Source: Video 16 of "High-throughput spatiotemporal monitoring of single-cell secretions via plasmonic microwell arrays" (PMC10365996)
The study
The authors place single cells in 200 µm microwells on a gold film pierced with nanoholes. Protein A/G on the gold captures IgG antibody; binding shifts the film's optical resonance, which a camera records as a change in transmitted near-infrared light, without labels.

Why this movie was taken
It is part of a study of IgG secretion before and after division in clonal mouse hybridoma cells (anti-CD45.1). It covers the daughters of one mother cell, after mitosis. This is a computed map, not a direct picture of cells: colour shows absolute intensity change from the first image, after background correction, from dark blue (0) to dark red (2,500; unit not printed). Positions occupied by the cells, found by machine learning and accumulated over time, are removed and set to zero. The dotted circle is not explained; it is probably the microwell border. The printed clock runs from 0 to 270 min, apparently 10 min per frame. No scale bar.

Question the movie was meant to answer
Is IgG signal detected around the daughter cells, and if so, when, where and how does it change over time?

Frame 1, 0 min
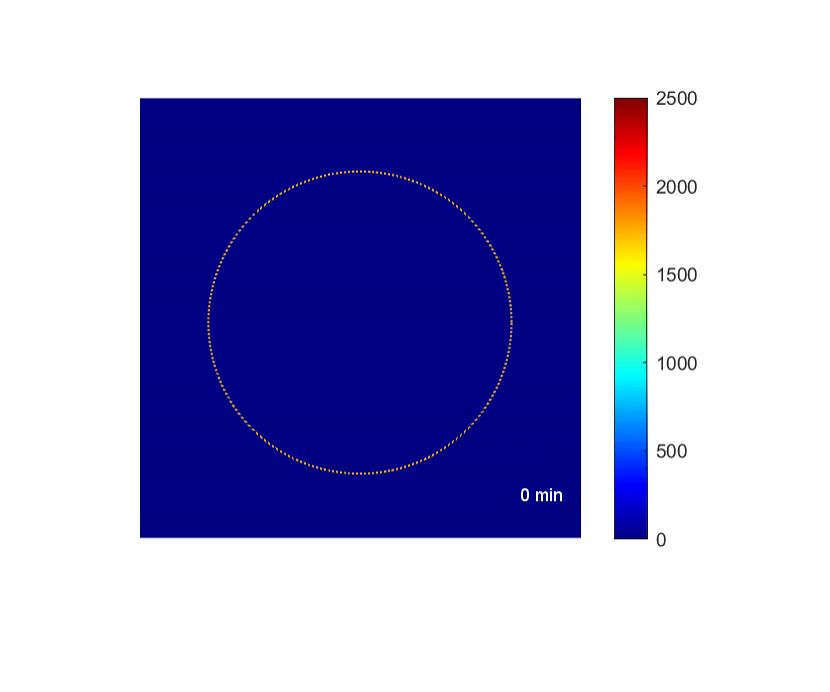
Two hybridoma daughters of one mother share a microwell whose floor captures the antibody they release. A hybridoma fuses an antibody-making B cell with a myeloma cell, so it both divides indefinitely and secretes one IgG, here anti-CD45.1. In such cells, heavy and light chains are assembled in the endoplasmic reticulum, pass through the Golgi and leave continuously in vesicles rather than from a stored pool. Each daughter should inherit a share of that machinery, though not necessarily an equal one.

Released IgG diffuses through the medium until protein A/G on the gold grips its Fc region. Because capture competes with diffusion, bound IgG should be densest near its source and build up with time, making the map closer to a running total than an instantaneous rate.

At 0 min the map reads zero everywhere, as it must, since this image is its own reference. It therefore cannot show whether the daughters already secrete, and the time since division is not stated. The paper's paired time-lapse of this well (Video 15) shows where they are: two touching cells of unequal size, outlined at about 18 and 22 µm if the dotted circle is the 200 µm well. Video 13 appears to show the same well earlier, with a mother described as secreting; she sat almost exactly where the larger daughter now sits. Her IgG may therefore already occupy sites around that cell.

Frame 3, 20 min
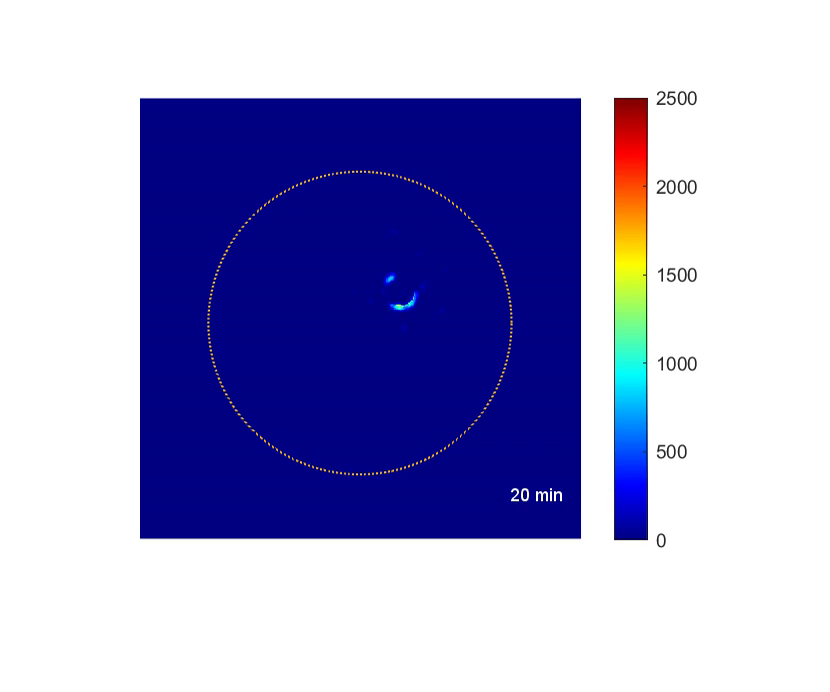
The smaller daughter is probably already releasing IgG within 20 min of the reference image, with the antibody caught almost where it emerges. A faint patch at 10 min grows by 20 min into an arc peaking near 1,500, hugging the side of that cell that faces away from its sister. A weaker spot lies in the notch where the two cells meet, so either could have supplied it. Nearly all the rest of the well stays near zero, including the gold beside the rest of the larger daughter.

IgG diffuses across a cell's width in seconds, so a deposit this tight suggests that protein A/G binds it quickly beside the cell. The lopsided arc could reflect release toward one side or closer contact with the gold there. In the paper's map of a non-secreting mother (Video 10), brief spots stay below about 700, so this arc is stronger than such background. However, the paired time-lapse shows the smaller daughter shifting by a few tenths of a micrometre and changing its optical pattern in these first 20 min, and absolute values hide the sign of the change. Persistence while the cell stays still would favour IgG.

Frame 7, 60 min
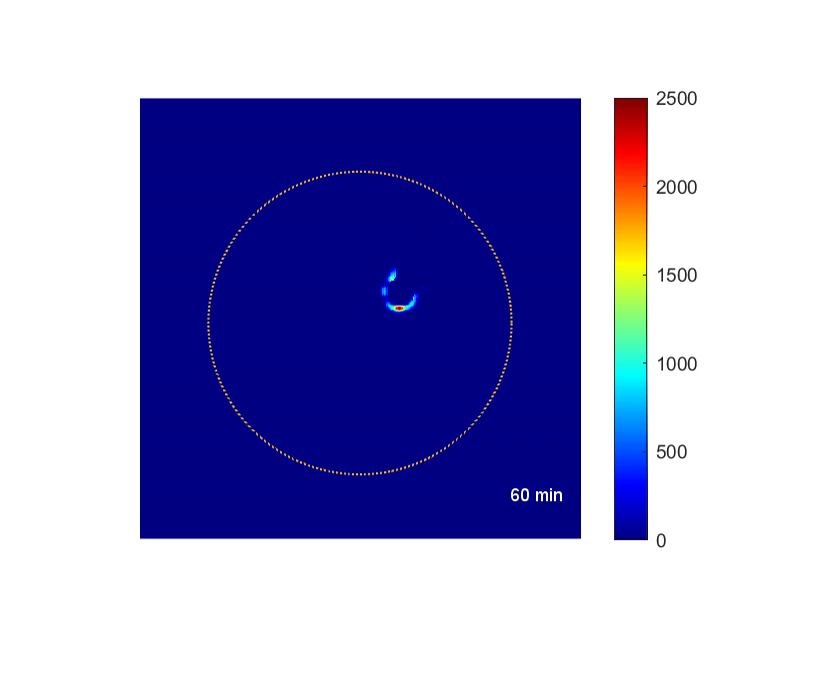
The smaller daughter is probably still secreting, with its IgG building up on the same sites beside it rather than spreading across the well. After a dip at 30 min, the strongest spot rises from about 1,350 to 1,900 by 40 min and about 2,200 by 50, then holds at 60. That slowing could mean local protein A/G sites are filling or that release has eased; this map cannot separate them.

By 50 min the opposite flank has also gained signal, to about 660, so the deposit now nearly encircles the side of the cell away from its sister, though unevenly. IgG therefore probably leaves around much of that daughter, with more captured on one side.

The rim remains only 3–4 µm wide, but in the paired time-lapse the smaller daughter moves by no more than about 0.1 µm per image after 20 min. A moving cell edge is therefore a poor explanation for the growth. A faint cap of about 400 beside the larger daughter at 50 min is gone by 60, when that cell's edge has moved outward by about 0.6 µm. Since spots of this strength also come and go beside the paper's non-secreting mother, the cap is not evidence of secretion by the larger daughter.

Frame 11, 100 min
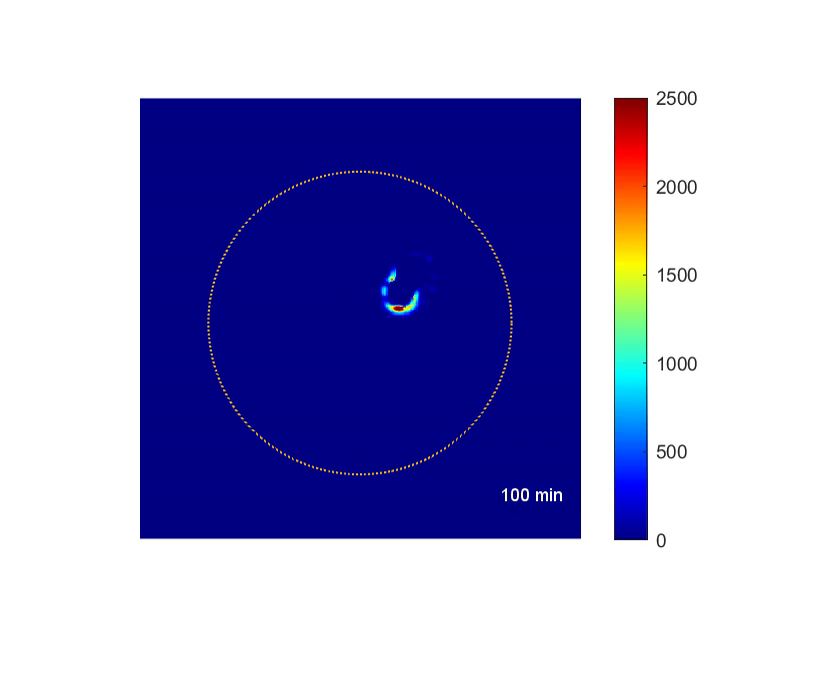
The smaller daughter probably continues to secrete, and protein A/G is now capturing its IgG over a slightly wider strip of gold. The strongest spot reaches the top of the scale by 70 min, so it can no longer show whether local sites are filling. Beside it, one flank climbs from about 900 to 1,300, and the outer edge of the deposit advances by roughly 2 µm. Because the paired time-lapse shows this cell holding still to within about 0.1 µm per image, the growth favours accumulating IgG over a shifted cell edge. The rest of the well stays near zero.

The cap beside the larger daughter behaves differently: it returns at about 300 by 70 min, narrows at 80, reaches roughly 850 at 90 and nearly vanishes by 100. That cell's edge steps in and out by 0.5–0.8 µm over the same images, and the cap strengthens when the edge withdraws and fades when it advances. Its moving edge therefore probably controls much of this signal, either by disturbing the light itself or by screening a small IgG deposit. Secretion by the larger daughter remains unproven.

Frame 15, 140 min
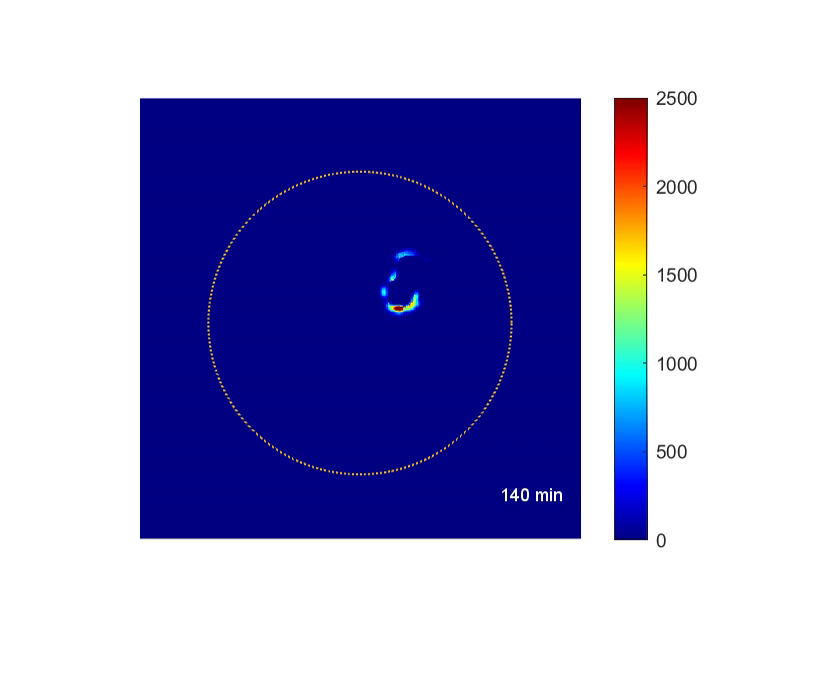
The smaller daughter's IgG probably stays bound beside it, but this interval gives no clear sign of further overall accumulation. The strongest spot remains at the top of the scale, so any gain there is hidden. One flank dips from about 1,300 to 850 at 120 min and recovers to 1,600, while the spot in the notch between the cells falls from about 1,300 to 950. The cell itself stays still, and IgG gripped by protein A/G should not leave and return so quickly, so the dip is more likely a measurement fluctuation than release from the gold.

The cap beside the larger daughter reappears at 110 min, reaches about 1,200 by 120–130, then drops to roughly 700. Its rise from 110 to 130 accompanies an inward withdrawal of that cell's edge by about 0.8 µm, so the moving edge probably contributes. Its fall at 140 has another cause, because the edge barely moves then. At its peak the cap exceeds the brief spots of under 700 in the paper's non-secreting map, so some captured IgG is plausible, but a signal that falls by almost half in 10 min is not yet a reliable deposit.

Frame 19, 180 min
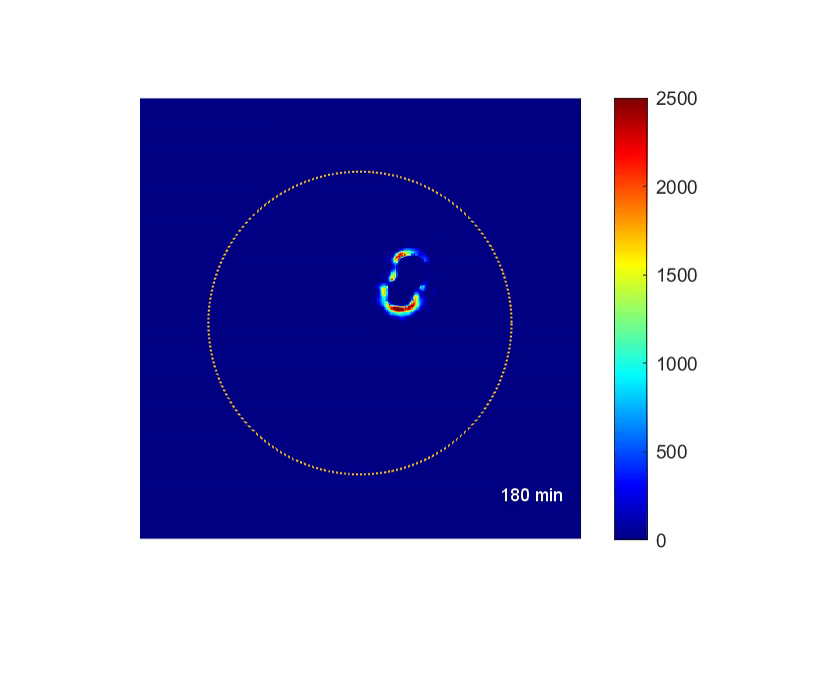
Both daughters are now probably secreting, with protein A/G holding IgG around each of them. The cap beside the larger daughter rises from about 700 to more than 1,800 by 150 min, stays high, and exceeds 2,000 by 180. It also reaches a little farther around that cell, although much of one side remains near zero. This sustained gain favours captured IgG over a briefly shifting edge, but IgG from the smaller daughter could still contribute.

Around the smaller daughter, the part of the arc at the top of the scale lengthens, the opposite flank rises from about 850 to 1,500, and the outer edge advances about 2 µm. Its sites are therefore still gaining signal where the scale can show it.

Most of this gain arrives beside both cells between 140 and 150 min, when neither cell edge beside the deposits moves appreciably in the paired time-lapse. A shared measurement fluctuation may therefore have deepened the preceding dip and exaggerated the jump; the smaller gains that follow argue for real accumulation. From 160 min the larger daughter also changes: its centre turns brighter in transmitted light, its outline becomes more angular and its edge draws in by about 0.4 µm. That may be a physiological change in the cell, but its nature is unknown. Most of the well stays near zero, so detectable capture remains local.

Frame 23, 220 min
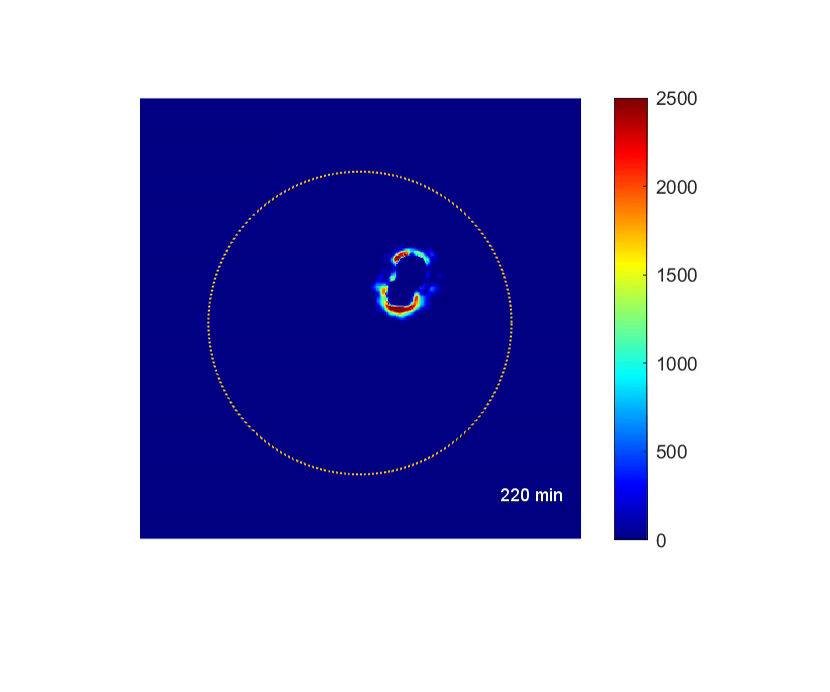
The smaller daughter is probably still secreting more than three hours into the recording, and protein A/G is keeping its IgG close by. The part of its arc at the top of the scale lengthens, and the opposite flank ends higher, near 1,800, after a dip at 210 min. Because signal can still rise there, capture has not clearly run out of sites.

The larger daughter's cap drops to about 1,400 at 190 min, then reaches the top of the scale by 210, while the smaller daughter's deposit as a whole strengthens at 190. The dip is therefore not shared by both cells. Bound IgG is unlikely to leave and return within 20 min, yet the paired time-lapse shows the cell's edge there steady from 180 to 200, so a shifting edge does not explain it well either. The same cell is changing inside: a bright flare appears at 210 min and an elongated bright bar at 220, without a visible furrow. It could be entering mitosis or becoming stressed, and its altered bending of light could affect nearby signal.

At 220 min signal nearly rounds the cap's far end, and weak patches appear a few micrometres beyond both cells; one image cannot establish wider spread. The spot between the daughters falls from about 2,000 to 1,200 in the last 10 min, more likely an effect of the larger cell's change than IgG release from the gold.

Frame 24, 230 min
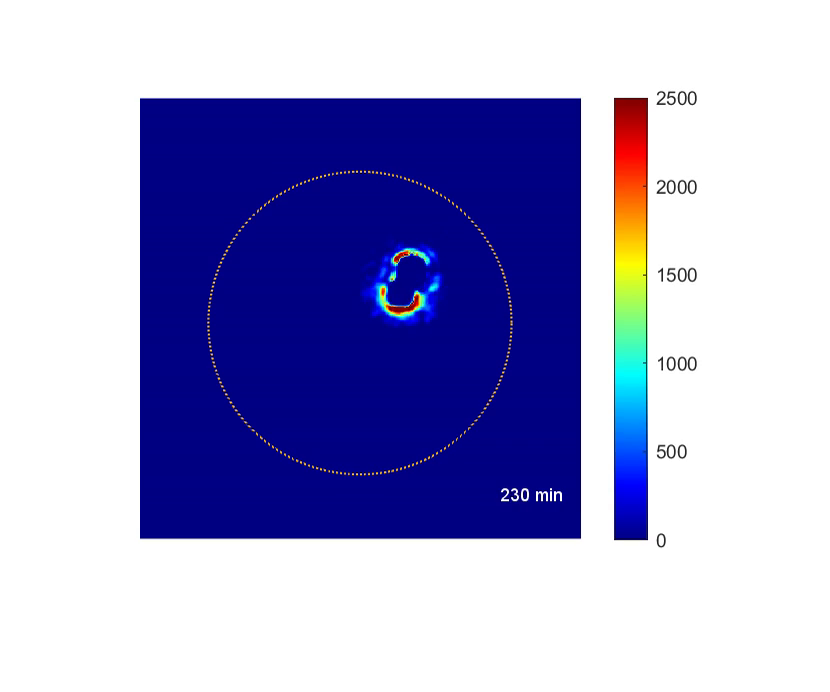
IgG may now be reaching protein A/G farther out, at the moment the larger daughter contracts. The area carrying signal above 200 grows by about 60% in one step, and weak patches lie around much of both cells, mostly within about 9 µm of them. The outlying patch near the junction rises from about 500 to 1,000. If sites beside the cells are filling, more IgG would escape to free sites beyond them. However, the smaller daughter's flank nearest that patch still climbs to the top of the scale, so capture there had not stopped.

In the paired time-lapse the larger daughter loses its bright bar between 220 and 230 min, the outline around the pair shrinks by about 4%, and the larger cell's inner pattern shifts about 2 µm toward its sister. A pulse of IgG released or leaked during that change is possible but unproven. Movement alone is a poor explanation, because the halo also surrounds the far side of the smaller daughter, which does not move. A small background shift remains possible: in the paper's map of another daughter pair (Video 12), a similar halo can shrink by more than a quarter between images. The larger daughter's cap is at the top of the scale, so gains there are hidden. The rest of the well stays near zero. Persistence would favour captured IgG.

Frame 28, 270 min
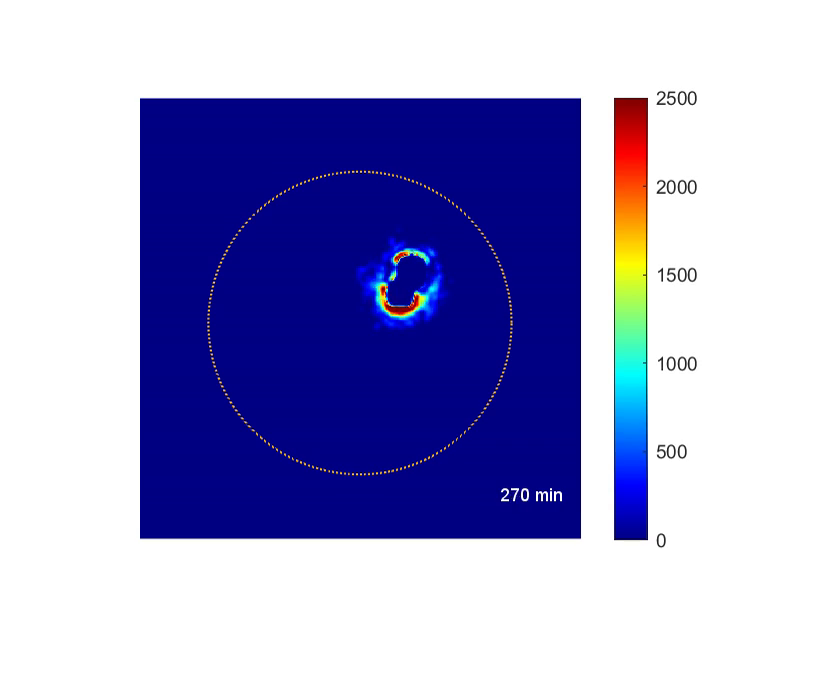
The smaller daughter has probably kept secreting to the end of the recording, with protein A/G now catching IgG in a broader halo. The weak halo lasts through every image from 230 to 270 min, and the area above 200 grows by another quarter, to about 1,300 µm². Most of it lies within about 11 µm of the cells, with a few patches near 20 µm. The larger daughter stays compact and almost still over this time, so continuing cell movement is unlikely to sustain the halo. Captured IgG is therefore likelier, although individual patches still flicker and slow background drift remains possible.

The smaller daughter's deposit thickens outward, and the zone just outside its flank near the junction rises from about 1,250 to 1,500. IgG is probably reaching sites farther out, perhaps as nearer ones fill, but the capped scale hides whether they have.

The larger daughter's cap shows no further growth: its peak is at the scale limit, where gains are hidden, and its weaker far end stays near 1,250. That cell may have slowed or stopped after contracting, or its nearby sites may be nearly full, some perhaps with the mother's IgG. Its weaker, later signal therefore does not prove unequal inheritance. Most of the well stays near zero, so detectable capture remains local.

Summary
A hybridoma continuously assembles IgG in its endoplasmic reticulum, passes it through the Golgi and releases it. Protein A/G on the gold then grips the Fc region, so the map approximates a running total of antibody caught near the cells. The daughters are masked here, but the paired time-lapse (Video 15) shows a smaller and a larger cell touching, and the deposits hug their outlines.

From the zero reference, signal beside the smaller daughter appeared by 10–20 min, reached about 2,200 by 50 min and the top of the scale by 70. A cap beside the larger daughter flickered from 50 min, in step with small movements of that cell's edge, became sustained from 150 min, and reached the top of the scale by 210 after a dip at 190. At 210–230 min the larger daughter flared, showed a bright bar and contracted; a weak halo spread around both cells at 230 and persisted, mostly within about 11 µm of them by 270 min. Continued release, with IgG reaching free sites farther out, probably explains this pattern. Most of the well stayed near zero.

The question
The movie answers partly. Signal consistent with secreted IgG is detected around the daughters: beside the smaller from 10–20 min, and beside the larger intermittently from 50 min, then lastingly from 150. It stays uneven and close to the cells, and by 270 min includes a weak halo. It grew in steps, notably at 150 and 230 min, rather than smoothly. The smaller daughter hardly moved after 30 min while its deposit grew, and the paper's non-secreting mother (Video 10) gave only spots below about 700 that vanished, so captured IgG is the best reading. However, absolute values hide the sign of change, no capture-free surface is shown, and drift can matter; a related nanohole platform uses empty wells to correct it (PMC11425908). Shared diffusion prevents firm assignment to each daughter, and scale saturation prevents reading rates near either.

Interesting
The larger daughter's lasting signal came about two hours later than the smaller's. Video 13, apparently of the same well, shows the secreting mother where the larger daughter later sits, so her IgG may already have filled sites there. Unequal machinery or poorer contact are alternatives, and leakage from the smaller, optically unchanging cell is not excluded. Confidence is low; compare sisters moved to fresh gold, with a viability marker.

Both deposits are strongest on the sides facing away from the sister. Release may be polarised away from the division plane, although cell contact, masking or earlier capture could produce the same pattern. Confidence in the pattern is moderate, in polarity low; image Golgi position and cell–gold contact alongside IgG across many pairs.

The halo emerged within about 10 min, just as the larger daughter contracted. That cell may have released a pulse of IgG, nearby sites may have filled, or the background may have shifted. Confidence is low to moderate; use an uncapped scale, vary protein A/G density, and add a DNA dye and a secretion blocker such as brefeldin A.

